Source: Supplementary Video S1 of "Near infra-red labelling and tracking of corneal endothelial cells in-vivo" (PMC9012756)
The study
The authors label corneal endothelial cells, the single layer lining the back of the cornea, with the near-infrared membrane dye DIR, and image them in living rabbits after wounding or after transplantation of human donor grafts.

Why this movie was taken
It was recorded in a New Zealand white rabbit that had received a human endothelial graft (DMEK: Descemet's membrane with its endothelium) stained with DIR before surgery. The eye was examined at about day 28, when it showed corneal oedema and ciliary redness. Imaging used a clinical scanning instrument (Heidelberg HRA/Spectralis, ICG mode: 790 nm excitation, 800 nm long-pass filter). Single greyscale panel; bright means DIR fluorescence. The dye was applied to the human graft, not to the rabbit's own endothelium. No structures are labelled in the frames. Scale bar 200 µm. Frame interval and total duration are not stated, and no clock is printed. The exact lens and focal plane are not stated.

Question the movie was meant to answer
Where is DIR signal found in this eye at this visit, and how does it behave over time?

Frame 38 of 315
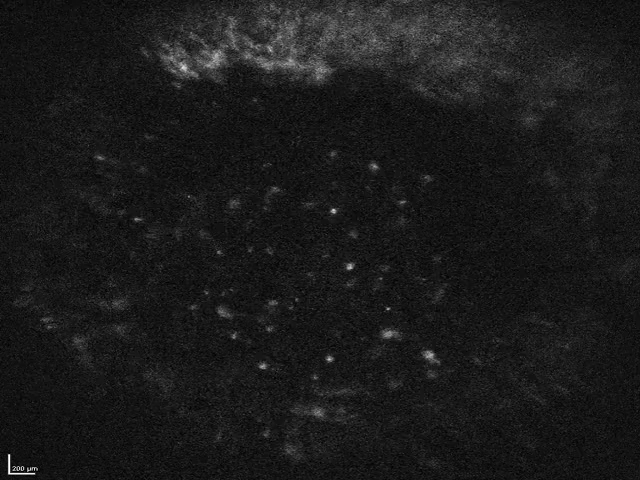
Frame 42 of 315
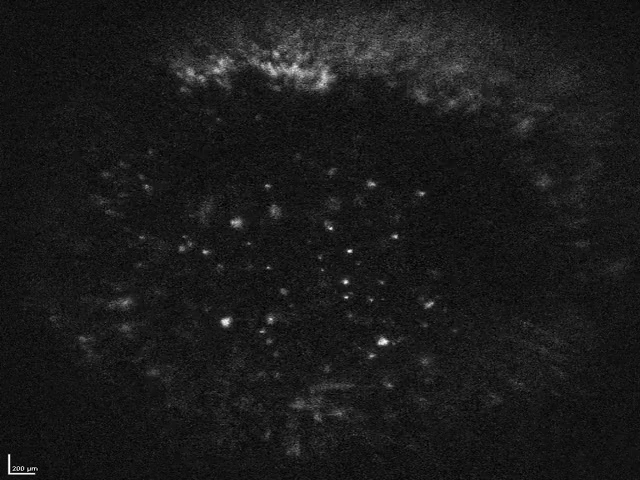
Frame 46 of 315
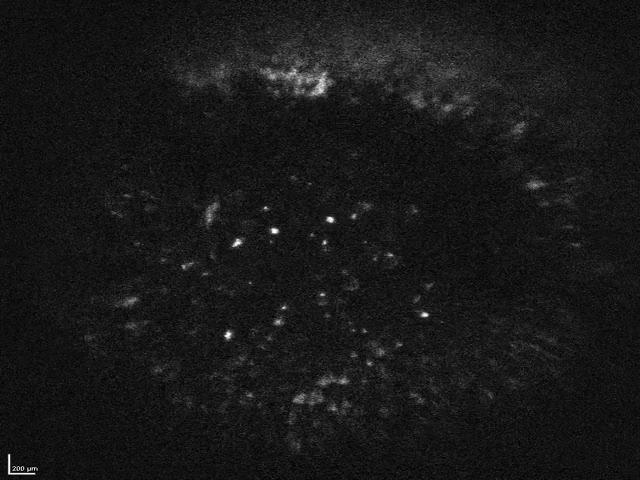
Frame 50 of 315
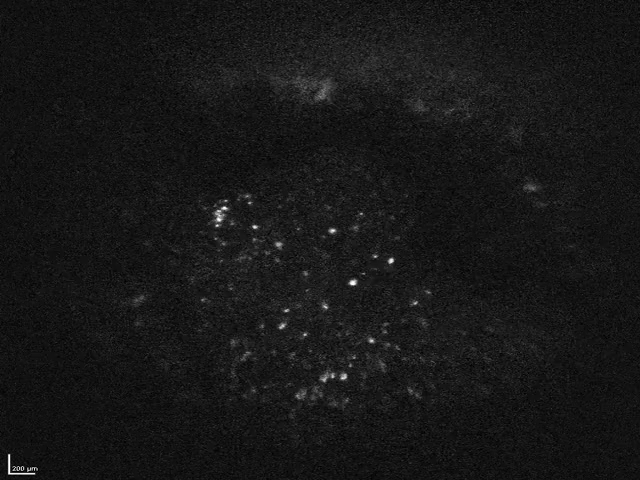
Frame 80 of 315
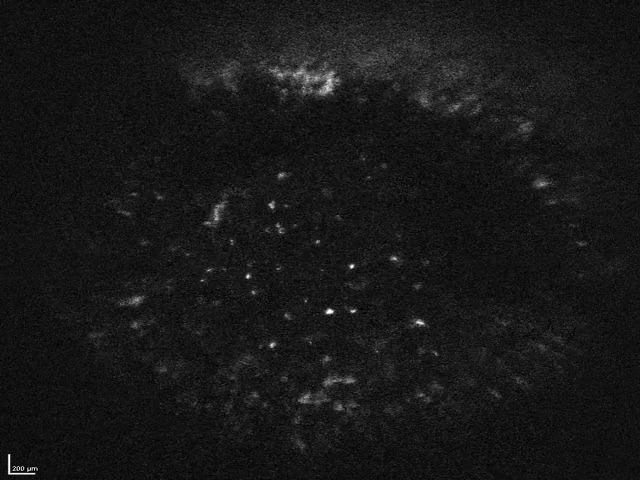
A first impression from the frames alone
Sharp-edged field of fixed DIR speckle more than 1 mm across, with a bare bay. Seen: fine speckle and haze keep the same pattern before and after a dimming, with a curved border that does not move; aqueous particles cross it. Inference: this is the best candidate for remaining graft or bare donor membrane, and the bay could be cell loss, a detached or folded area, or unlabelled host cornea. A border made by an opening in front of or behind the layer is not excluded.

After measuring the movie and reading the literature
Failing graft shows a fixed, edged dye patch
In one rabbit eye with a failing human corneal graft, one focus setting shows a faint fixed patch of dyed dots that ends at a clean border beside an empty area; it is probably dyed graft material still attached, but why it stops there is untested.

First, what failed. I wanted to show that the border in this movie is the graft edge already visible a week earlier. The outline test cannot show it: the day-21 outline fits no better than a right angle or a straight line, and 55% of shuffled outlines fit as well. OCT or histology of this visit is not available. What follows concerns one eye, one visit and one focus excursion.

A human corneal graft stained with a near-infrared dye was failing in a rabbit eye. Most of the movie shows bright bodies drifting in front of the iris. Around frames 48-74 the focus leaves the iris and a different layer appears: fine speckle on a faint haze, ending beside a dark bay.

The speckle is fixed: 106 of 128 spots recur in separate halves of the interval, against 14 by chance, and none lies in the bay. The pattern correlates at 0.77 across the dimming. A brightness step was fitted on all three border segments in 32 of 32 unique frames, roughly 120-200 µm wide at its best. The left and lower limits simply fade.

Whether this is an anatomical edge or a shadow is less certain. The top segment is narrower when the iris is blurred (rho 0.52), which favours an edge in the speckle's layer; the right and lower-right segments lean the same way without reaching significance. The eye hardly moved, so the border's stillness proves little. The first reader's claim that aqueous particles cross it is not supported: about one particle was found in the bay in frames 40-104. That absence could suggest an obstruction, although other peripheral regions were sparse too.

The paper supplies context. Figure 10a shows an edged labelled sheet with a dark surround at day 21, and Figure 10d shows rounded attached cells at day 28. Figure 9 shows dye-free graft periphery in an eye with a different course. Figure 8 warns that dye uptake itself can be patchy early on. The authors describe lost fluorescence, patchy attachment and floating cells, but no border at day 28.

The likely reading, about 65%, is attached dyed graft material bordering an area without it. That this is the old edge is only a visual impression (about 35%). Recent loss, an obstruction and uneven dye remain open. What is left as new is small: a fixed, edged field visible at a focus that the paper does not illustrate.

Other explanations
These rivals concern the cause of the border and overlap with the main reading; none is excluded.
(a) Cell loss during rejection made or reshaped the edge: about 20%. For: fluorescence falls between days 21 and 28 (Fig. 10) and the outlines are not shown to match. Against: a comparable dark surround already existed at day 21. Not measurable in one visit.
(b) Opacity, fold, lid or aperture in front of the layer: about 15-20%. For: moving particles are almost absent from the bay in frames 50-130; only the top edge significantly sharpens as the iris blurs; no useful gaze shift. Against: iris spots are visible just beyond the bay; other peripheral regions are also sparse (mirror 2.0, lower right 0.6 per frame in frames 93-130), and the same screen region holds 4-7 per frame after gaze changes, although the tissue there has then changed.
(c) Uneven dye uptake within attached cells: about 5-10%. Fig. 8b,d shows dye patchy over viable graft at time 0, more uniform by 24 h.
(d) Optical-section limit on a curved cornea: below 5% for the crisp border, because brightness rises again beyond it; likely for the soft left and lower limits.
(e) Detached graft: few percent; no OCT of this visit.

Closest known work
PMC9012756 (opened; nearest): same case, edged labelled sheet at day 21, attached round cells at day 28, DIR-free graft periphery in Fig. 9. Left as new: only that a fixed edged field can be seen in the day-28 movie at a focus the paper does not illustrate. PMC5627903 (opened, passages): calcein-labelled DMEK grafts on a clinical scanner, graft periphery with dead cells and bare membrane; no rejection. PMC7392701 (opened, passages): slit-lamp endothelial rejection line after DSAEK; a boundary of immune cells, not a limit of labelled donor cells. PMC6533462 (opening seen in search only): repopulation despite detached DMEK graft; no dye.

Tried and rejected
Outline match to Fig. 10a: uninformative; 55% of shuffled outlines fit as well. Mirror image fits worse (0.54 mm) but its reversed trace fits about equally (0.25). Equal-scale partial fit 0.12 mm, but at 53 degrees of rotation. Relative motion of border, speckle and iris: inconclusive, gaze too still. Radial edge search: noisy. Unaligned spot recurrence: spoiled by jitter, redone. Particle crossing: not supported. No repeat of the border evident by eye at later gaze or focus. Five searches found no other DIR-labelled corneal graft followed through rejection.

